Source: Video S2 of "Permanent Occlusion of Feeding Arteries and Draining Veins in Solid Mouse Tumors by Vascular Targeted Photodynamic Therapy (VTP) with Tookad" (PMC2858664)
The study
The authors grow MADB106 rat mammary carcinoma tumors in the earlobe of CD1 nude mice and image the vessels live, under anaesthesia, during Tookad-VTP (vascular targeted photodynamic therapy). Tookad, a light-activated sensitizer, is injected into the tail vein while the ear is lit with a 763 nm laser. The standard protocol is 5 min of light alone (light control), then sensitizer under continued light for 10 min.

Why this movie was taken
It follows blood flow in the superficial vascular bed of the tumor. Red blood cells from a donor mouse were stained with the fluorescent dye 4-Di-10-ASP and injected so that about 1% of circulating red cells are labelled. Single greyscale panel from a fluorescence macroscope with a video camera; the opening is labelled "Tumor Vascular Bed Before VTP". The larger, regularly scattered bright round spots are not identified in the paper. No clock or scale bar is visible in the first and last frames; frame interval and playback speed are not stated.

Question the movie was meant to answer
How do labelled red blood cells move through the tumor's surface vessels before and during the treatment, and does this change?

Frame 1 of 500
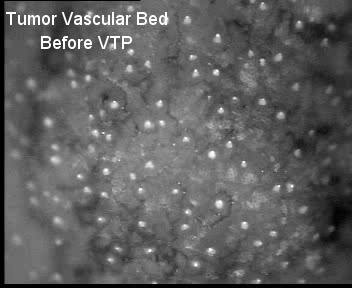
The tumor in this mouse ear lives on blood delivered by a superficial network of host and newly formed vessels. Mammary carcinoma vessels are typically tortuous, leaky and unevenly perfused, so red cells may race through one branch and stall in the next. Only about 1% of the circulating red cells carry 4-Di-10-ASP, which makes each labelled cell a sparse tracer of flow in its vessel. The treatment attacks this supply: from other work, Tookad stays largely within the circulation, and when lit it passes electrons or energy to oxygen, generating reactive species inside the vessels. The red cells therefore carry both the oxygen the photochemistry consumes and the signal that reports whether flow survives.

Here the bed is untreated, as the title states. Thin, winding dark tracks are probably vessels, where haemoglobin absorbs light, and the finest bright points, some lying along these tracks, are probably labelled red cells. The much larger, regularly spaced bright spots are too big and too evenly placed to be single red cells; hair follicles with their sebaceous glands in the overlying skin are a plausible guess. One still frame cannot show whether the cells are moving, so baseline flow has to be judged from the frames that follow.

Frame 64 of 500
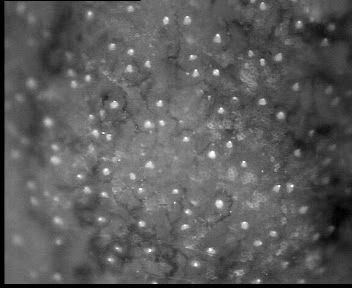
Blood is flowing through the tumor's superficial network: labelled red cells travel along the dark, winding tracks in single file while the tissue around them stays put. This confirms the fine points as red cells and the tracks as perfused vessels. Individual cells can be followed, so direction is clear in several branches. In the curved vessel, they round the far side of the brightest lower spot and continue along its lower limb. In the vertical vessel of the upper tumor, they run from the upper margin toward the mid-tumor. Speed differs between branches: a cell covers this upper vessel about three to five times as fast as cells creep round the curve, as expected where vessels differ in width, length and driving pressure.

In the short segment left of the brightest spot, some cells turn off into a side branch, so it is a fork. A few small points stay in place, including several toward the right side of the bed. They may be arrested cells or simply fluorescent tissue. The large spots never move, which fits fixed skin structures such as follicles. The title has gone, but nothing visible indicates that treatment has begun.

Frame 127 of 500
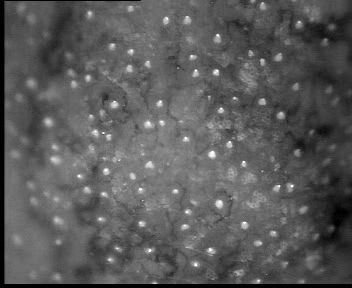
The tumor bed is steadily perfused, with labelled red cells keeping the same direction in each vessel followed. Beside the brightest lower spot, a cell emerges from a short inner branch and joins those coming round the curved vessel, and both streams leave along the same lower limb. Two slow streams also meet in the left part of the lower tumor. Converging flow of this kind suggests collecting, venule-like vessels, although the branches' identity is not marked. The upper vertical vessel passes several cells in succession and remains the faster route.

In the short segment left of the brightest spot, one cell creeps into the side branch while others pass straight on, so the fork divides red cells unevenly from moment to moment.

The points toward the right side, and a bright point between two large spots in the left part of the bed, stay put throughout. Such persistence beside moving cells fits arrested cells or fixed fluorescent tissue. The dark tracks hold their courses and, in the curved vessel, their contrast, so neither dilation, general stasis nor vessel loss is visible.

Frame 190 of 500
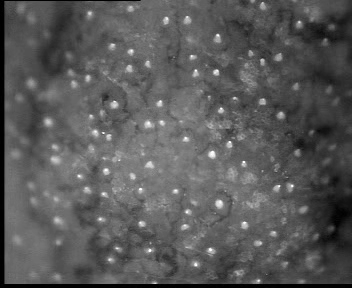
Red cells are still moving through the tumor's surface vessels at uneven but sustained speeds. One bright cell runs most of the visible length of the upper vertical vessel in about 50 frames, while cells in the curved vessel creep along more slowly; two of them travel in tandem down its lower limb, one just behind the other. In the left mid-tumor, another labelled cell passes from one branch into a common, leftward-running vessel. Vessels side by side thus deliver red cells at very different rates, which is typical of tumor networks and would make oxygen delivery uneven.

The curved vessel keeps its dark blood throughout. The upper vertical vessel lightens slightly partway through and darkens again while cells keep passing, so a brief fall in red-cell content is possible, but the change is small. The fixed points in the left part and right side persist. Nothing yet shows stasis or a treatment effect.

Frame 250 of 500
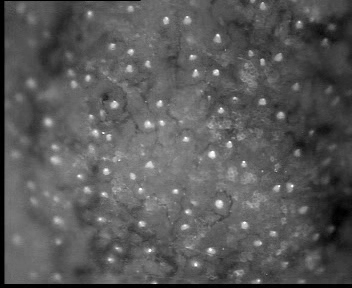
Red cells still perfuse the tumor's surface bed, with the same directions and a similar spread of speeds as before. In the lower tumor, a bright labelled cell enters from a side branch, reaches a junction beside the thin winding vessel and moves on down a shared channel, so these lower branches form a joined, flowing network. Other cells round the brightest spot in the curved vessel, pass through the short segment to its left and cross the mid-tumor loop. A further cell runs down the upper vertical vessel, still faster than those in the curve.

The thin winding branch fades briefly and returns. This may be a gap between red cells passing through, although slight tissue movement in depth could also do it. The curved vessel stays dark throughout, so the network as a whole shows no trend in filling. The fixed points in the left part and on the right remain. Up to the end of this clip nothing resembles slowing, lasting constriction, widespread stasis or a treatment response.

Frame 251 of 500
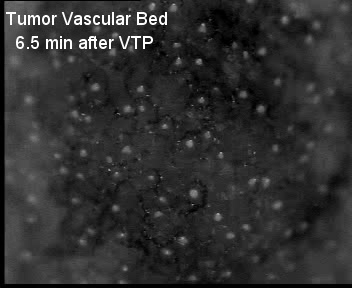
The same tumor bed is now shown 6.5 minutes after VTP, per the title, across a cut, so what happened in between was not seen; whether the time runs from the start or end of treatment is not stated. The shifted but preserved pattern of large spots identifies the region and strengthens the case that they are fixed skin structures.

Many vessels now carry more fine points, probably labelled red cells, strung along the winding lower branches and around the mid-tumor vessels. With only about 1% of cells labelled, such crowding suggests that red cells are slowing or packing in these vessels, as expected if inflow or outflow is failing. The darker picture could alter which points show, and one frame cannot prove arrest. Not every point is new: one between two large spots on the left and several in the right-hand group sit where fixed points already lay before treatment.

The curved vessel beside the brightest lower spot still contains dark, patchy blood, so it has not emptied. In other work, VTP causes vessel constriction, stasis and clotting (PMC7116708). In a companion recording of the same treatment, a feeding artery narrows from view about one to two minutes after onset.

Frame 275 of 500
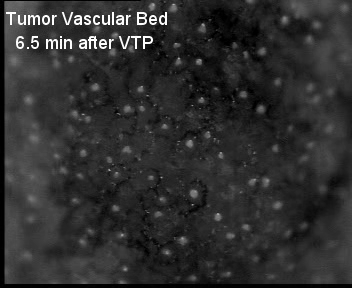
Red cells in the tumor's surface vessels now appear to have stopped. The labelled cells along the winding lower branches and around the mid-tumor vessels hold their positions throughout the interval, and none travels along a vessel. The same branches carried cells visibly along their length before treatment, so if both clips play at one rate, even the slower of those cells should have shifted noticeably by now. This strengthens the earlier reading that the crowding reflects slowed or packed blood, and suggests widespread stasis. The interval is short, however, so very slow creep cannot be excluded. The right-hand group also stays put, but several of its points were already fixed before treatment, so it says less.

The curved vessel beside the brightest lower spot and the branches to its left remain dark and patchy. Blood is therefore probably trapped rather than drained, as would happen if the driving pressure were lost or the outlets blocked. These frames cannot separate upstream constriction from clotting or red-cell packing. Trapped cells would no longer renew the tissue's oxygen.

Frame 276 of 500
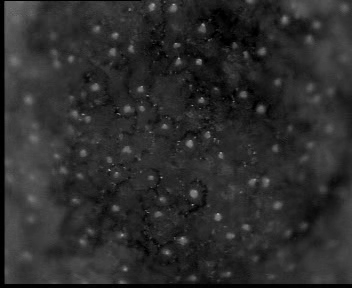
The tumor's surface vessels did not visibly change over this single frame step. The labelled red cells around the mid-tumor vessels and along the lower branches keep their positions. That agrees with stasis but adds little, because even flowing cells might move only slightly in so short a time.

The title's removal uncovers the upper tumor, where the vertical vessel, the faster route that passed labelled cells in single file before treatment, is still dark and now carries more fine points along its length. This vessel has therefore not emptied, and the crowding of probable labelled red cells extends to it as well. Retained, crowded blood in both the upper and lower tumor suggests a failure across the surface network rather than one blocked branch, although whether the cells in this upper vessel are stationary can only be judged from later frames.

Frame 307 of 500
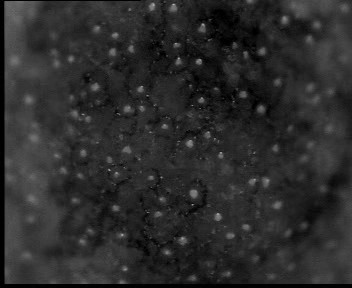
The blood in the tumor's surface network remains stalled. Over this longer stretch, distinct labelled red cells hold their places along the winding lower branches, beside the curved vessel and around the mid-tumor vessels, and none can be followed along a vessel. The upper vertical vessel, uncovered at the start of this interval, is now informative: its beaded points stay fixed along its length. Before treatment a cell crossed most of this length in about 50 frames, so at the same frame rate one would have travelled more than half of it in this time. Stasis therefore extends to what had been one of the faster branches.

The vessels do not visibly empty or refill, and the broad, blurred dark band at the right margin, perhaps a larger and deeper vessel, keeps its course. Steady dark blood with unmoving cells fits blood trapped without an effective pressure gradient. Whether upstream constriction, clotting or packed red cells holds it there remains unresolved.

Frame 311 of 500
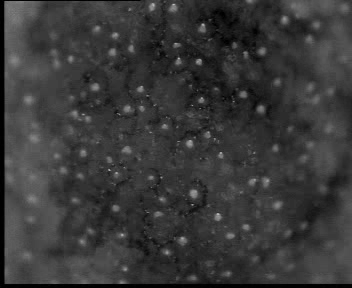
The red cells in the tumor's surface vessels remain stalled, with no movement over these four frame steps. The labelled cells beside the short dark vessel in the left mid-tumor, along the winding lower branches and in the upper vertical vessel keep the same positions and spacing from frame to frame.

Successive frames add one check: cells moving quickly through a still-open branch should appear briefly at new places, and no clear passage of that kind is seen. This makes it less likely that the earlier, wider sampling missed fast flow, though the span is too short to exclude slow creep or catch an occasional passing cell.

The whole field lightens in two steps here, dark vessels and bright spots alike. Such an abrupt, nearly uniform rise is best explained by the camera or display, so it means neither that the vessels lost blood nor that more labelled cells arrived. The curved vessel and lower branches still stand out dark against their surroundings.

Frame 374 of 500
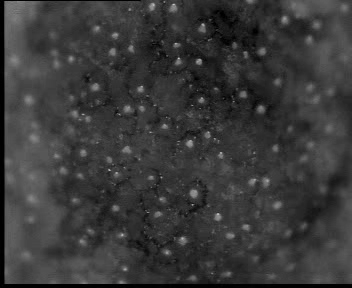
The tumor's surface circulation stays arrested, with no sign of reperfusion. Labelled red cells around the mid-tumor vessels, along the winding lower branches and in the upper vertical vessel keep their positions and spacing throughout. Before treatment, a cell in the upper vessel crossed most of its visible length in fewer frames than this, and cells in the slower curved vessel advanced clearly. If both clips play at the same rate, the loss of flow is therefore general, and any remaining creep must be much slower than the slow baseline flow. The point between the paired large spots on the left that was also fixed before treatment is no evidence of new arrest.

The curved vessel and winding lower branches remain dark, so they have kept their red cells rather than drained. Slightly crisper points in some lower branches lie in unchanged places, so they do not indicate refilling. Without fresh red cells, the tissue these vessels supply is probably becoming hypoxic, but the frames do not measure oxygen.

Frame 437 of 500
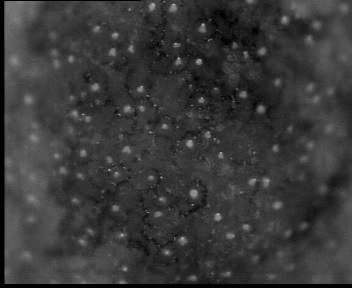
The tumor's surface circulation is still arrested, with no visible restart. Labelled red cells along the winding lower branches, near the mid-tumor vessels and in the upper vertical vessel keep their places and spacing, and no new ones are seen passing between them. Labelled cells still circulating elsewhere in the mouse are therefore probably not reaching these branches in any number.

The beaded look of the upper vertical vessel and the winding lower branch persists, with bright points set along dark blood in fixed order. The beading may reflect packed red-cell clumps separated by plasma, which would resist flow, though the frames cannot tell clumps from clot. The curved vessel stays dark, so its blood remains trapped. Holding through another stretch, in branches that all carried moving cells before treatment, the stasis looks stable for as long as this clip runs. How long that is in real time is not stated.

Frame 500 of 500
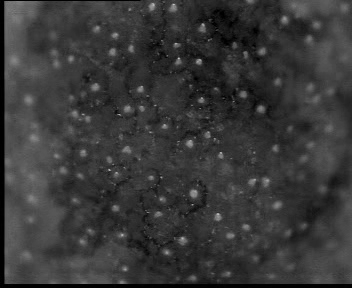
The tumor's surface circulation ends the recording still arrested, with no sign of restart. Labelled red cells along the winding lower branches, around the mid-tumor vessels and in the upper vertical vessel keep their places and spacing. Some points in the right-hand group look slightly fainter, but they dim in place rather than move off, so this is no evidence of flow. The curved and upper vertical vessels still hold dark blood, so they have neither drained nor refilled.

Compared with the single-file flow before treatment, the stop across fast and slow, upper and lower branches fits a network-wide loss of driving pressure or outflow, probably from constriction, clotting or packed red cells acting together. In companion recordings of the same treatment, a feeding artery narrows and bright clots build up in vessels, so both are plausible here. Because the treatment itself falls in the cut, this movie cannot show which failed first. Nor can it reveal flow in the blurred, probably deeper vessel at the right margin, or whether the stasis is permanent.

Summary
Tumor cells depend on red cells passing through a winding surface network. About 1% of circulating red cells carry 4-Di-10-ASP, so fine points trace flow, while haemoglobin probably darkens the vessels. Before treatment (frames 1–250), labelled cells moved in single file through many branches, each vessel followed keeping its direction. Some cells divided at forks, and some streams merged. Speeds differed several-fold between neighbours, and vessel filling changed little. A few points stayed fixed.

The movie then cuts to 6.5 min after VTP, per its title (frame 251). More points now lined most vessels followed, and they held their places through frame 500, without visible refilling or drainage. The elapsed time within each clip is not stated; at the roughly 25 frames per second implied by the clock of a companion recording, each would last about 10 s. The surface circulation had probably stopped with its blood trapped inside. From other work, VTP leads to vessel constriction, stasis and clotting (PMC7116708). Stalled cells would stop renewing oxygen, but the movie shows neither the onset nor the tissue's fate.

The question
The movie answers partly. Before treatment, single labelled cells can be followed (frames 1–250): fastest in the upper vertical vessel, crossing most of its visible length in about 50 frames, and about three to five times slower in the curved vessel. Without a scale or stated frame rate, absolute speed is unknown. At the post-treatment time point, no cell moves in any vessel followed (frames 251–500), including both of these. Movement therefore changes from directed flow to apparent stasis across upper and lower branches. Treatment itself falls in the cut, so flow during it, the order of failure and the exact time of arrest are not shown. Extremely slow creep, deeper flow and later recovery remain unresolved, and no untreated time control appears.

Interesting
1. Stopped vessels keep dark, beaded blood and many labelled cells (frames 251–500). Failed outflow, clotting or packing could trap cells, though loss of inflow alone might too. Retention is fairly certain; crowding is moderately so, because the picture's brightness differs between clips and the curved vessel shows no clear increase. Companion recordings show a feeding artery narrowing and clots forming during treatment. Platelet and fibrin labels, plus arteriole and venule diameters filmed through treatment in this bed, would separate causes.

2. Before treatment, neighbouring branches carried red cells at very different speeds (frames 1–250). Slow branches may receive less oxygen and sensitizer, making photochemistry uneven, yet fast and slow branches had both stopped afterwards. The speed difference is well supported; its effect on treatment is a guess. Filming the whole treatment with oxygen imaging would show whether slow branches stop first.

3. Some points were already fixed before treatment, including one between two large spots on the left and several on the right (frames 1–250), and they reappear in place afterwards (frames 251–500). They cannot count as newly arrested cells. They may mark stalled branches or fixed fluorescent tissue; confidence in either is low. Imaging before and after donor-cell injection, with a plasma tracer, would distinguish these.

